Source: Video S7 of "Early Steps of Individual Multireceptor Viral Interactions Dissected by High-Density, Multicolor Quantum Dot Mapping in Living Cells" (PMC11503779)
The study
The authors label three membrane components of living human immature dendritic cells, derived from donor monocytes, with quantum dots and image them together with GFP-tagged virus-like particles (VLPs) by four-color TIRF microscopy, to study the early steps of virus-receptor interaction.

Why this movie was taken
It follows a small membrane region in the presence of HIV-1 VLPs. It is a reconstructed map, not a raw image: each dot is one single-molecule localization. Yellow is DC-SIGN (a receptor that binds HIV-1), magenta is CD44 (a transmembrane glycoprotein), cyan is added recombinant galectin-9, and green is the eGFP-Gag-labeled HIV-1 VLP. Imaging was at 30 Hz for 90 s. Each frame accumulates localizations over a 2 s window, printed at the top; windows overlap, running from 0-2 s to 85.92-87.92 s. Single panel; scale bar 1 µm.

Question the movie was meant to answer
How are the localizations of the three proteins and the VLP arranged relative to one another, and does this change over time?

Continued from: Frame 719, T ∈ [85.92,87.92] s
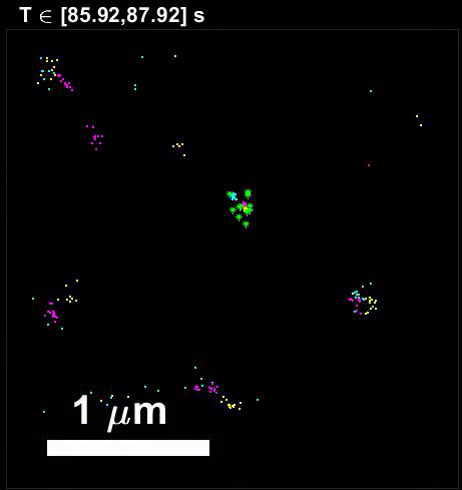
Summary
In the dendritic cell's membrane, DC-SIGN, CD44 and galectin-9 are each confined in small domains amid sparser, mobile molecules. At 0–2 s they overlap partly in two mixed regions, while CD44 also sits nearly alone in compact spots. One mixed domain persists throughout. From about 0.4 µm across it separates by 25–28 s into neighbours, each roughly 0.1 µm wide, with CD44 in the middle, and keeps tightening until about 45 s. VLP signal recurs there from about 35–37 s and strengthens after 40 s. It stays to the end, with gaps at about 42.5–45 s and 51.5–54 s, without visible receptor recruitment or reordering. Many domains share an upward, rightward motion, about 1.4 µm (16 nm/s) for the central one; the VLP travels the last 0.6 µm with it. Domains without detected virus gain, lose and rearrange partners over seconds. After about 86.5 s all labels thin together, probably because the data ended. Each cluster may be only one or a few quantum dots.

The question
The movie answers partly. The three proteins lie within about 0.07–0.15 µm of one another at the central domain, adjacent more than intermixed, and the VLP scatters over them. This arrangement exists before virus is detected (0–2 and 25.68–27.68 s) and persists with it (41.76–43.76, 62.64–64.64 and 76.8–78.8 s). Its tightness changes; its order largely does not. The lower-right domain is a useful comparison: without detected virus, its CD44 core halves in width and it gains lasting DC-SIGN and galectin-9 neighbours from about 45–55 s. Other work proposes that galectins link DC-SIGN's glycans to CD44 and so to actin [PMC5532264], which would suit such neighbours, but this movie cannot show linkage. One VLP associating with one domain cannot show that the VLP causes or stabilizes the arrangement, or which protein binds it. Loose eGFP localization, marker overlap and possible colour misregistration limit finer conclusions.

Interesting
1. The central domain starts tightening about 20 s before VLP detection and reaches its final compactness just as the VLP becomes regular. Either the VLP settles on a forming platform, or an undetected particle helped organize it. The lower-right CD44 tightens too, which favours a virus-independent process. I am confident of the sequence, not the cause. A brighter capsid label, with no-virus and DC-SIGN-blocked controls, would help.

2. An isolated DC-SIGN spot stays put from about 51 s, apart from a gap, while the central domain rises about 0.5 µm. It could be anchored DC-SIGN, or a quantum dot stuck to the glass. Either way, stage drift alone cannot explain the domains' motion. Their speed, about 1 µm/min, lies within the range of actin flow in the lamellum of other cells (0.05–2.5 µm/min) [PMC2535565], and other viruses ride such flow [PMC2518865], so a flowing cortex is plausible. Coverslip fiducials, an actin label and actin inhibition would test this.

3. VLP detections become more numerous between 42 and 78 s, opposite to simple photobleaching. The particle may approach the coverslip, or its detection may improve; I am unsure. Raw eGFP intensity and multi-angle TIRF would test this, and blocking DC-SIGN would test whether closer approach needs receptor binding.

